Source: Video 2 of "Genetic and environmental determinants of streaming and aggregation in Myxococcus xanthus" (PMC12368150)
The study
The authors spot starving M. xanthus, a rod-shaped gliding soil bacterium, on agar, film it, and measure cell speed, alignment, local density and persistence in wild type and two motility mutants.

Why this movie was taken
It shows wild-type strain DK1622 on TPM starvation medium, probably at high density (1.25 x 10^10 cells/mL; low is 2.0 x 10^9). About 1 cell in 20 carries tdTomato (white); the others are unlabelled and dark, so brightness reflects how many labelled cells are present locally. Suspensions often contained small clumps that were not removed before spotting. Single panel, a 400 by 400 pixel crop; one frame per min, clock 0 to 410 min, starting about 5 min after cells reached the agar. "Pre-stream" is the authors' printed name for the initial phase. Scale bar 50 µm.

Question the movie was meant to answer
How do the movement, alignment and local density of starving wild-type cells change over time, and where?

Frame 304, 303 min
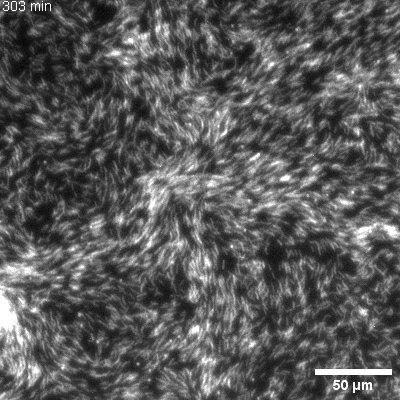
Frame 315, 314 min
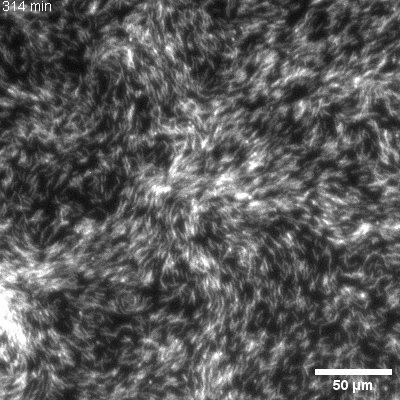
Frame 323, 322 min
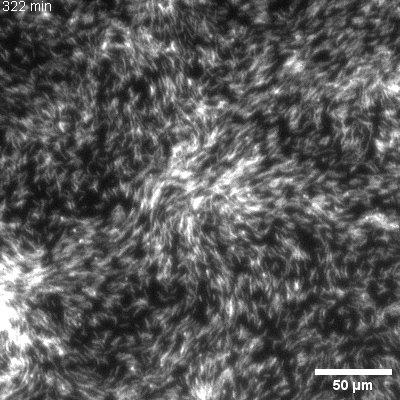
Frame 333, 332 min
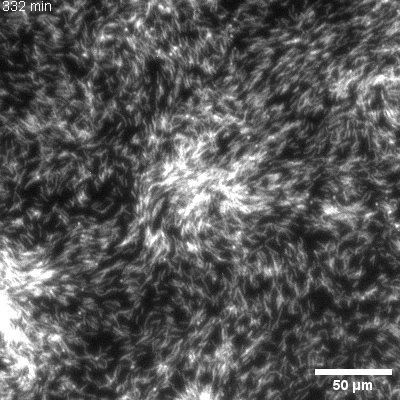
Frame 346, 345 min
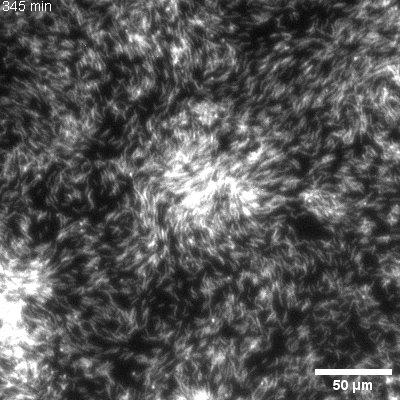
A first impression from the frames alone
The defect's splay seems to swing by roughly a quarter turn as the lasting aggregate forms. Seen: from about 155 to 292 min cells arch over the top and fan mainly downward. By 314-322 min the arch wraps the left flank, and from 332 min onward the clearest splay points right. The notes treat the right-hand splay as the old defect persisting, but its axis differs. Inference: either one defect rotated, or the old one was lost and a new one arose with the aggregate. The failed gathering (281-296 min) belonged to the downward fan and the lasting one to the rightward fan, so the change in polarity could matter for which gathering survives.

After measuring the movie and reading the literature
Alignment fault drifts, without a quarter turn
In one movie of starving Myxococcus, the comet-shaped fault in cell alignment where a lasting aggregate formed already pointed diagonally down and right beforehand, and afterwards drifted about 25 to 35 degrees toward the right, so the reported quarter turn is not what the cell directions show.

Against my reading first: the drift is larger than usual. Over 60 minutes (300-360) the central axis changed by about 33 degrees, and only 3 of 20 independent intervals from 15 other high-density defects changed as much; their median was 9. A defect beside the aggregate in MOESM2 also turned 40 degrees across that aggregate's start. Continuity is not proven at fine scale, because my linking tolerates small hops. Everything about this site rests on one defect and one aggregate.

Starving Myxococcus cells pack like a liquid crystal, and where their alignment cannot be made consistent there are comet-shaped faults, +1/2 defects. The first reader thought the central comet swung from pointing down to pointing right as the lasting aggregate formed, and that this might decide which gathering survives.

Cell orientation, measured with an estimator that recovered synthetic defects, shows otherwise. A single coarse-scale defect is present at every sample from 260 to 360 min. From 270 to 309 min its tail lay 40-46 degrees below rightward, not straight down; later windows give 28, 44, 32, 25 and 16, settling near 10. About a fixed centre the axis does not turn significantly between 280 and 340 min, while site brightness roughly doubles. The sectors explain the impression: beforehand cells splayed both down and right; the right arm stayed and the lower arm tilted away. At two-minute resolution the axis jumps back and forth, with a short-lived defect pair at 332-334 min, so replacement by a neighbouring defect is possible. After about 345 min the fixed-site defect signal weakens to chance level, and late angles may describe the mound's rim; that is inference.

The link to survival is not supported. The left-hand gathering was bright from about 240 min and faded at 300-310 min, while the axis passed from 42 to 28. One handover cannot separate cause, consequence and coincidence, and flow and polarity were not measured. No other movie (0 of 5 opened) gave a clear match.

Printed labels and Fig. 3G identify this as the paper's 'stream intersection' example, most likely Video 3. The authors mention occasional defects at aggregate sites but no consistent link; neither the text read nor Figs. 3, S2, S3 and S7 give an axis. Layer formation at +1/2 defects is established in this species (PMC11754464). What remains is a modest reorientation at one site, of unknown cause.

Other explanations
(1) Quarter turn tied to the lasting aggregate: about 3%. For: downward fan to the eye before, rightward after; low-end drift is real. Against: start is about 40-47 deg, not 90; fixed-centre axis flat to 340.
(2) Old defect replaced by a new one: about 17%. For: jumps near 324 and 348 min and a +/- pair at 332-334, in odd and even frames. Against: one coarse defect throughout. Not decided: linking allows 16-px steps, and at fine scale a hop is possible.
(3) Projection through a thick mound as the whole account: about 5%. For: fit strength at chance level at the fixed site after 360. Against: lower arm already tilting at 315.
(4) Polarity selects the surviving gathering: not supported, and not testable with one aggregate. The left gathering was bright while the axis went from about 67 to 42; it faded at 300-310 as the axis went 42 to 28, so timing alone does not separate cause, consequence or coincidence.

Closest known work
Nearest opened: PMC11754464 (Han et al. 2025; passages). Same: M. xanthus, mean influx to +1/2 defects promotes new layers; nucleation stochastic and driven by polarity fluctuations. Differs: no reorientation of the comet axis during lasting aggregation in the passages read. Left as new: only the modest axis drift and loss of one splay arm at one site.
PMC12368150 (source, read): this aggregate as a stream intersection; no axis.
PMC9929493 (passages): theory, activity gradients rotate +1/2 defects; no aggregation, not tested here.
PMC10019763 (abstract only): myoblast bilayering from monolayer order.
Copenhagen et al. 2021 (Nat Phys): not found by search, not opened; known through the citing papers.

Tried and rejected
Fixed-loop winding number: too noisy, many isolated half-charge flips. First synthetic test failed because the defect sat on a grid node; repeated off-node. 8-px smoothing gave extra pairs. Inner-ring (8-25 px) axis swings by tens of degrees before any aggregate. My first control (median 17 deg over 60 min, 17.5% at least 35) pooled overlapping intervals and mixed strains and densities; replaced by a check, which is less favourable to 'ordinary wander' (high-density median 9 deg). Cell flow, polarity and layer depth were not measured.

